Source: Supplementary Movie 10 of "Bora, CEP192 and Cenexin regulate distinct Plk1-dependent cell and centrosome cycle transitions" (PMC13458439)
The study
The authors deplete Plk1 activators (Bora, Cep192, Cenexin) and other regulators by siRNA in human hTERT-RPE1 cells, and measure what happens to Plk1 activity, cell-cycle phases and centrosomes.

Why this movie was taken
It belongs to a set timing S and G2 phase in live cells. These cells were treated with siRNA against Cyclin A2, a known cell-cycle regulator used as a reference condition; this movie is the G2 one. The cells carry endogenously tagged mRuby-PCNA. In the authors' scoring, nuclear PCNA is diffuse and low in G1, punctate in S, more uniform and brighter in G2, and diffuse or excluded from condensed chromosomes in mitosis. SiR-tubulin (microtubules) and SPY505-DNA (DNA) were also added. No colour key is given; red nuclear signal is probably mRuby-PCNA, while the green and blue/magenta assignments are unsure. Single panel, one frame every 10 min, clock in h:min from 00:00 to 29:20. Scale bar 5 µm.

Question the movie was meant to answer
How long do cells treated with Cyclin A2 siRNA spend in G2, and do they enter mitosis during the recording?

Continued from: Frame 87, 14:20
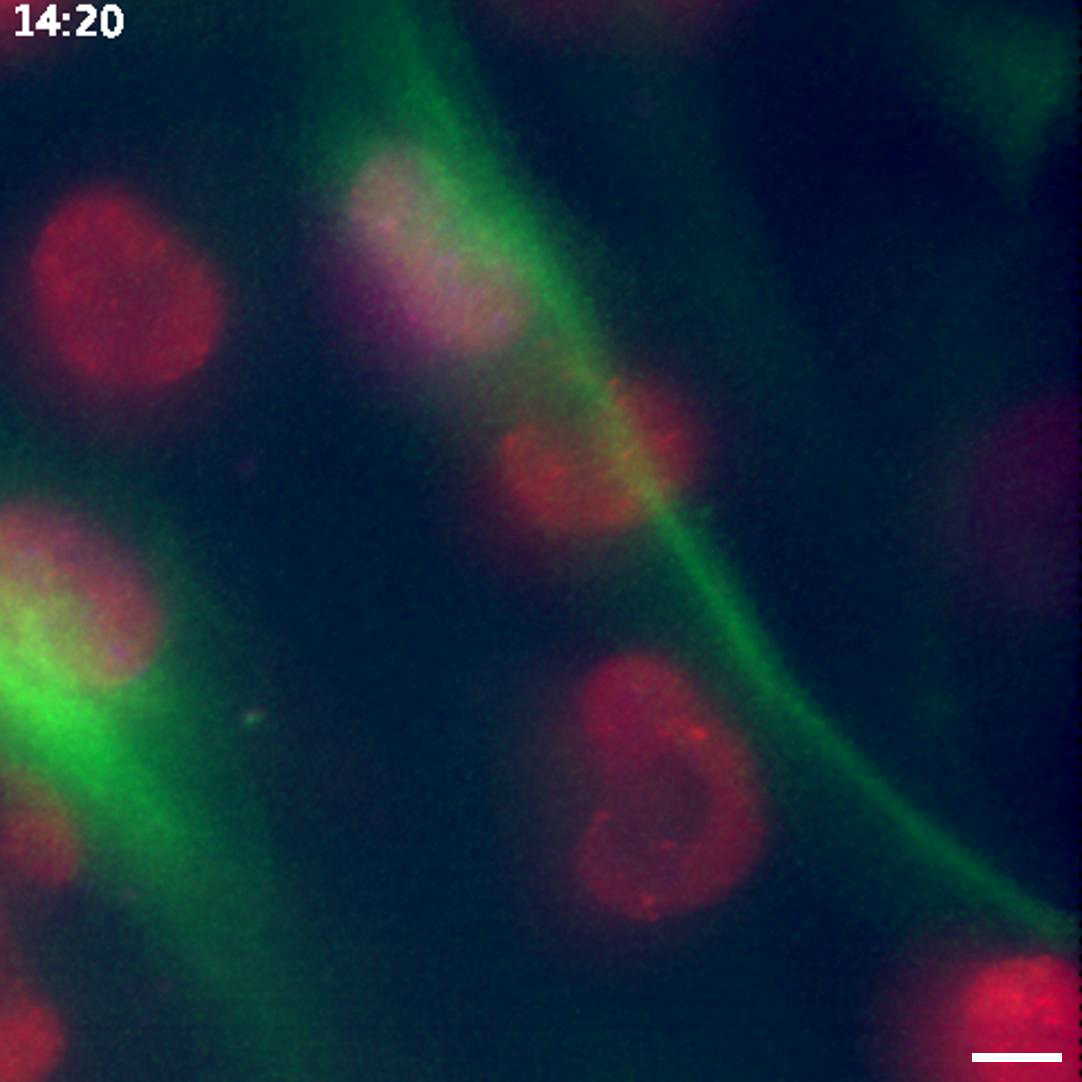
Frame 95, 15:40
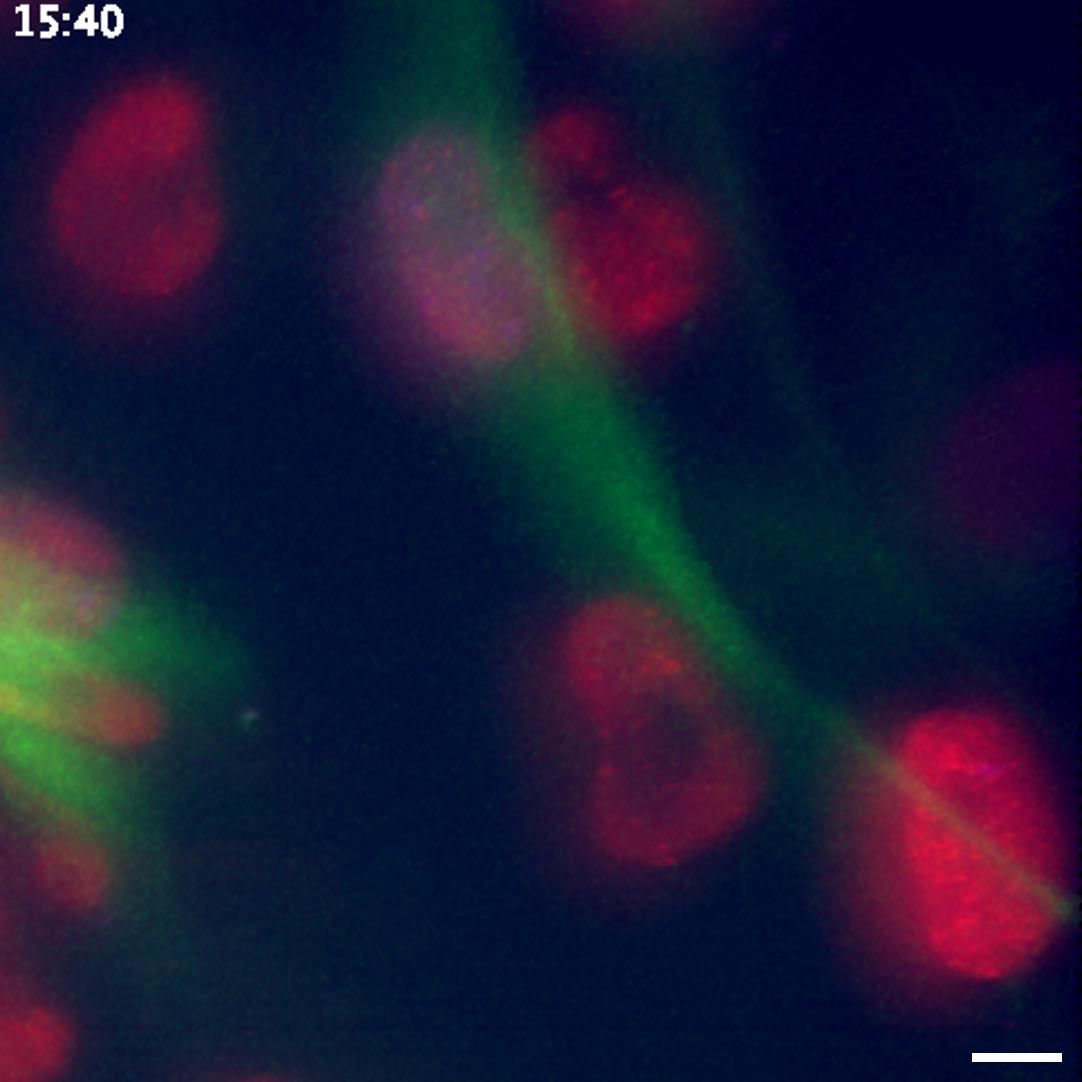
The central cell still shows no sign of mitosis: its nucleus is intact with nearly even PCNA, and its microtubules remain an elongated interphase array. Counted from the loss of its last clear focus at about 05:10, its G2 is now 10 h 30 min. The tight cable loosens and broadens beyond the nucleus, while a thin distal strand persists across the incoming bright nucleus. The cell is probably reshaping its migration process.

The lobed nucleus crosses to the other side of the cable by about 15:00 and emerges with its small lobe and several PCNA specks. Its cleft at 14:20 was therefore more likely overlap or transient squeezing than lasting cutting. The specks reappear as the nucleus clears the cable, so better visibility, rather than renewed replication, could explain them.

The kidney-shaped nucleus keeps a cluster of PCNA foci beside its indentation, supporting slow late S phase. The dense-microtubule neighbour withdraws its long process and extends a shorter one; the nuclear lobe appearing between its bundles cannot be assigned confidently to that cell.

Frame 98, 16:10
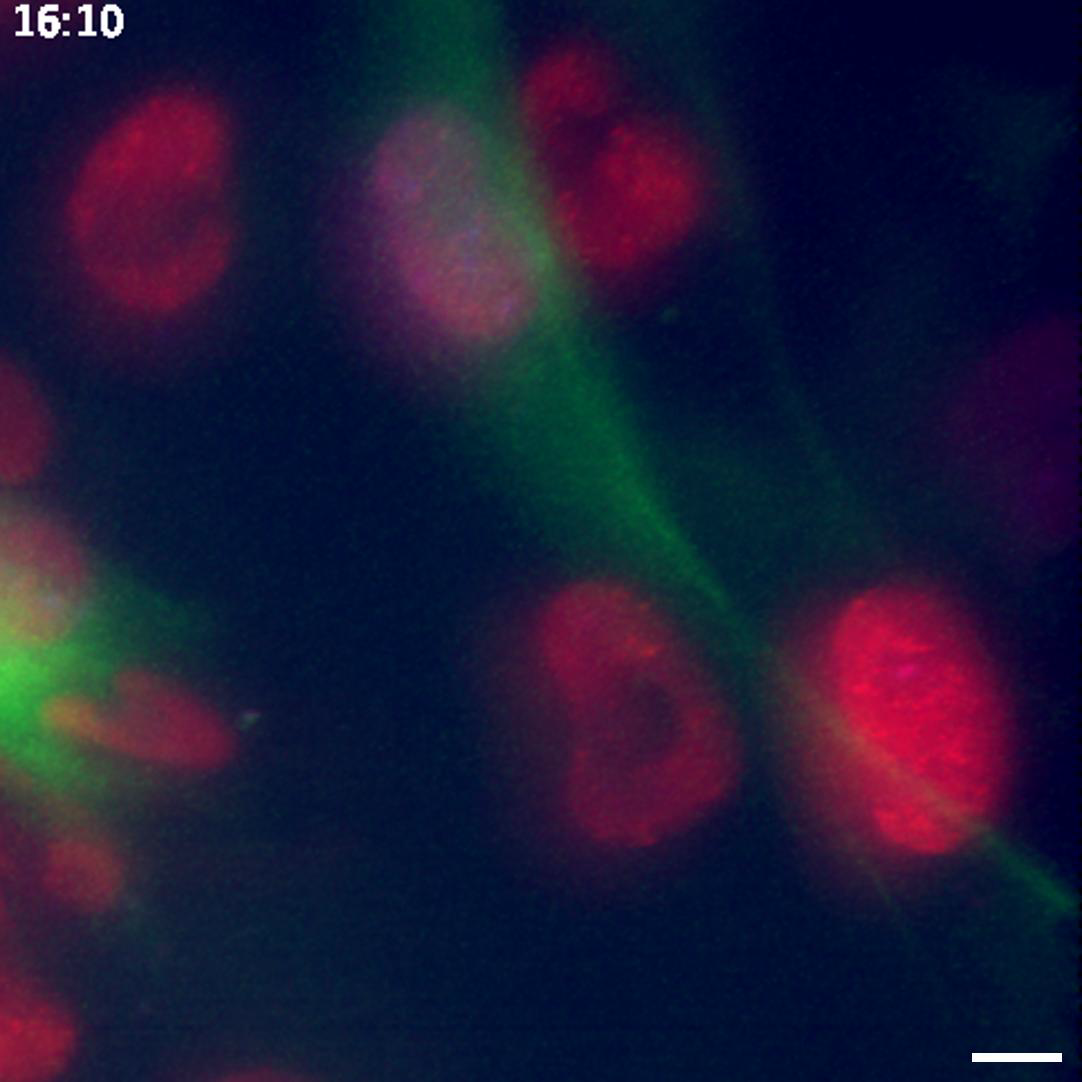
The central cell remains in interphase, with an intact nucleus, nearly even PCNA and a long microtubule process. Counted from the loss of its last clear focus at about 05:10, its G2 is now 11 h. The process narrows toward the bright nucleus but still reaches past it. That nucleus travels roughly 7 µm in 30 minutes while the strand stays nearly fixed, so the two probably belong to different, overlapping cells. Its PCNA stays streaky and saturated, leaving its phase uncertain.

The kidney-shaped nucleus keeps its PCNA cluster beside the indentation, so local late replication probably continues, although slow repair is possible.

Beside the dense microtubules, the nuclear lobe grows into a larger body with a narrow tail still among the bundles. A nucleus is probably being squeezed or pulled out by migration forces, but its owner remains unclear. It shows no condensed chromosomes. The separate lobed nucleus also moves away, its two lobes still apparently joined and its specks less distinct, which focus could explain.

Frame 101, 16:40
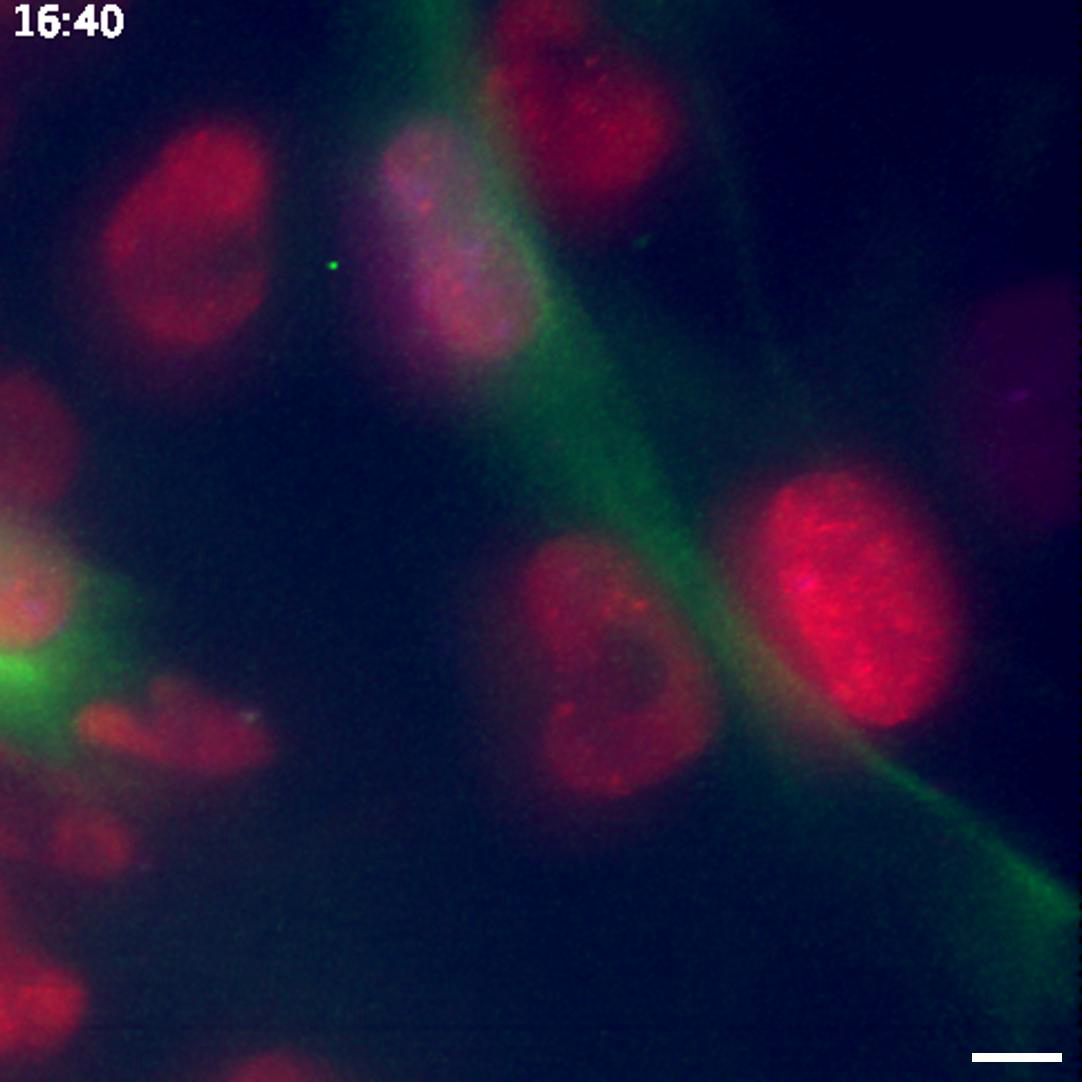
The central cell holds its interphase state while its migration process spreads at the far end. Its nucleus stays intact with nearly even PCNA apart from a tiny speck, and no spindle forms. Counted from the loss of its last clear focus at about 05:10, its G2 is now 11 h 30 min. The microtubule process widens between its neighbours, and a faint fan opens beyond its distal strand, probably a broadening protrusion.

The bright nucleus travels another 7 to 8 µm and almost clears the strand, which stays in place; this strengthens the reading of two overlapping cells. Its PCNA remains streaky, so its phase is still uncertain.

The kidney-shaped nucleus keeps its PCNA cluster beside the indentation, and specks appear across from it and at the rim. Late replication probably continues, though focus may reveal some specks.

The tailed nucleus shifts about 2 µm, drawing its tail largely clear of the dense microtubules. Its body and tail stay joined, which fits nuclear deformation during migration.

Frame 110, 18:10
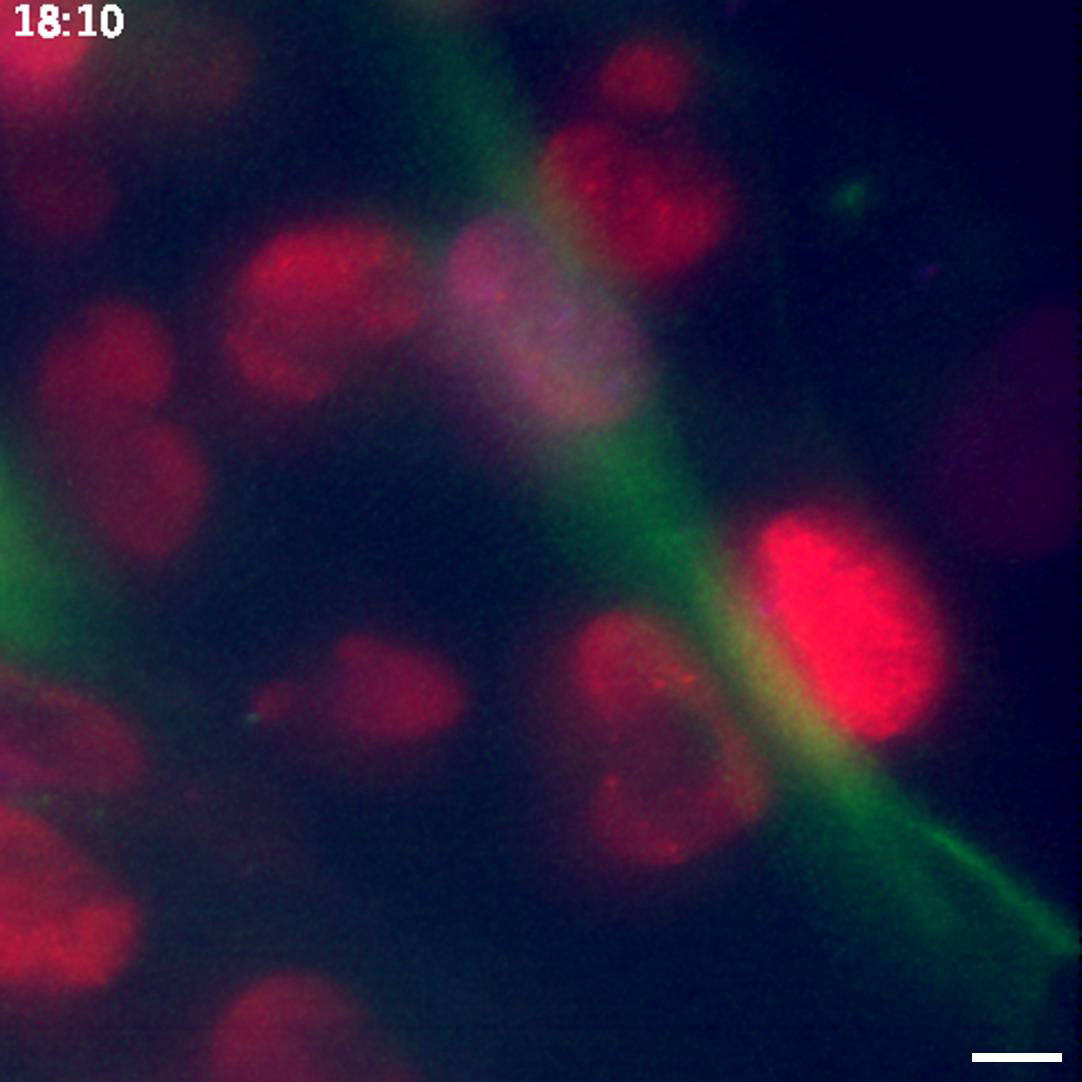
The central cell now pulls its nucleus forward into the protrusion it built earlier, and it is still in interphase. The intact, nearly even-PCNA nucleus advances 6 to 7 µm toward the distal fan, while the strand edge shifts only about 2 µm; microtubule motors and actomyosin probably drive this. Counted from the loss of its last clear focus at about 05:10, its G2 is now 13 h. A sustained arrest, or exit from G2 without mitosis, is increasingly plausible.

The bright nucleus nearly stops migrating, and its PCNA becomes brighter and loses its streaks. Completed replication and G2 entry could explain this, but saturation could erase texture too.

The kidney-shaped nucleus keeps its focus cluster, now followed for nearly six hours, so very slow replication or persistent repair must both be considered.

The tailed nucleus travels roughly 11 µm and rounds up, its tail shrinking to a small bulb, which supports recovery from squeezing. The lobed nucleus across the cable carries a small lobe on a thinning or broken neck, without chromosome condensation, so this is not mitosis.

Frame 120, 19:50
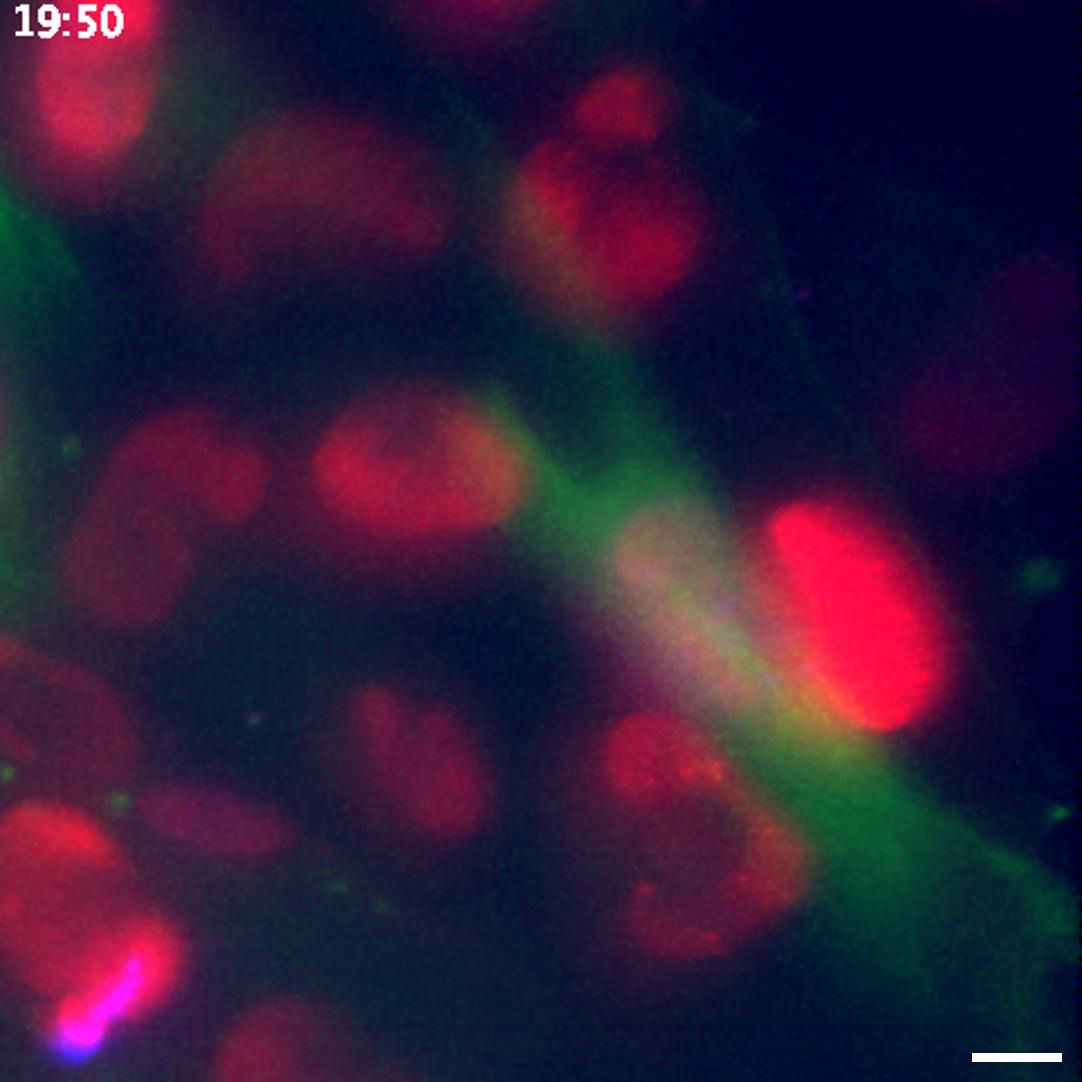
The central cell completes a migration step while staying in interphase. Its nucleus slides about 19 µm along the microtubule process and reaches the bright nucleus, roughly three times the previous advance. The rear array thins and has left the lobed nucleus by 19:50, with two short branches behind, so the cell is probably retracting its tail as motors and actomyosin move the nucleus. The leading fan broadens, with no rounding or condensation. Counted from the loss of its last clear focus at about 05:10, its G2 is now 14 h 40 min.

The kidney-shaped nucleus keeps its PCNA cluster after seven and a half hours, far longer than the late foci of the paper's control S-phase movie, which clear by about 04:30. Very slow or stalled replication fits, and persistent repair is also possible. The tailed nucleus draws its bulb in and is left only notched, supporting recovery from squeezing.

A compact, intense rod, probably condensed DNA, appears abruptly over a lower nucleus by 19:50. It could be a metaphase plate seen edge-on, but with no visible spindle, a dying-cell fragment is likelier.

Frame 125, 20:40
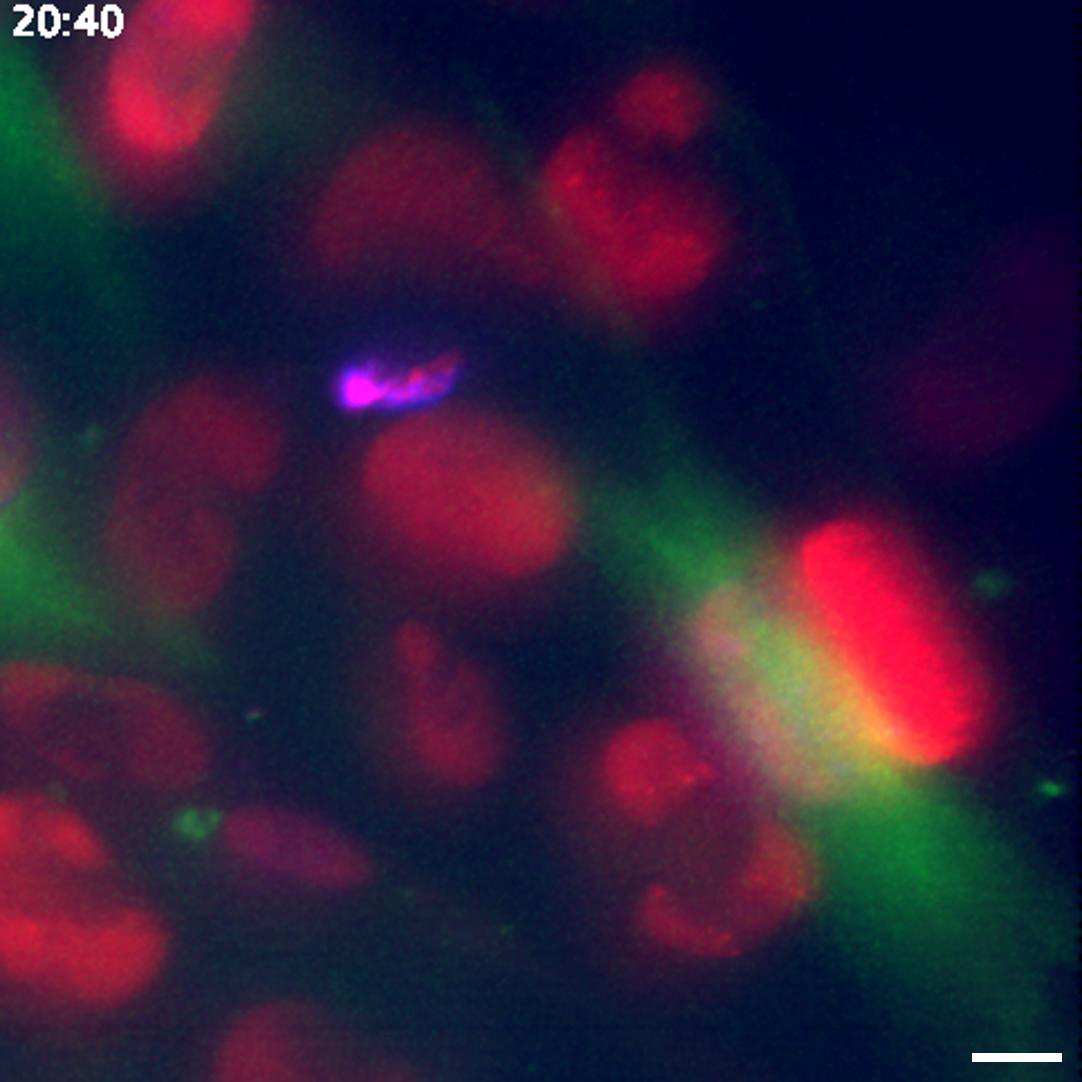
The central cell keeps migrating in interphase, pulling its nucleus another 6 to 7 µm along the microtubule array and beside the bright nucleus, which moves only about 2 µm. Its rear branches shorten to a stub, consistent with tail retraction by actomyosin, and microtubules become dense along the nucleus's flank. There is no rounding, condensation or spindle. Counted from the loss of its last clear focus at about 05:10, its G2 is now 15 h 30 min, so arrest or exit from G2 remains as plausible as slow entry.

The intense rod is not a metaphase plate: it travels almost 40 µm in uneven steps, turning as it passes over several intact nuclei. A loose dying-cell fragment with condensed DNA, drifting above the layer, fits best, so it gives no evidence of mitotic entry.

The kidney-shaped nucleus keeps PCNA specks beside its indentation and in the facing arm, with contrast that has not dropped since 18:10. Its slow replication or repair therefore shows no sign of finishing.

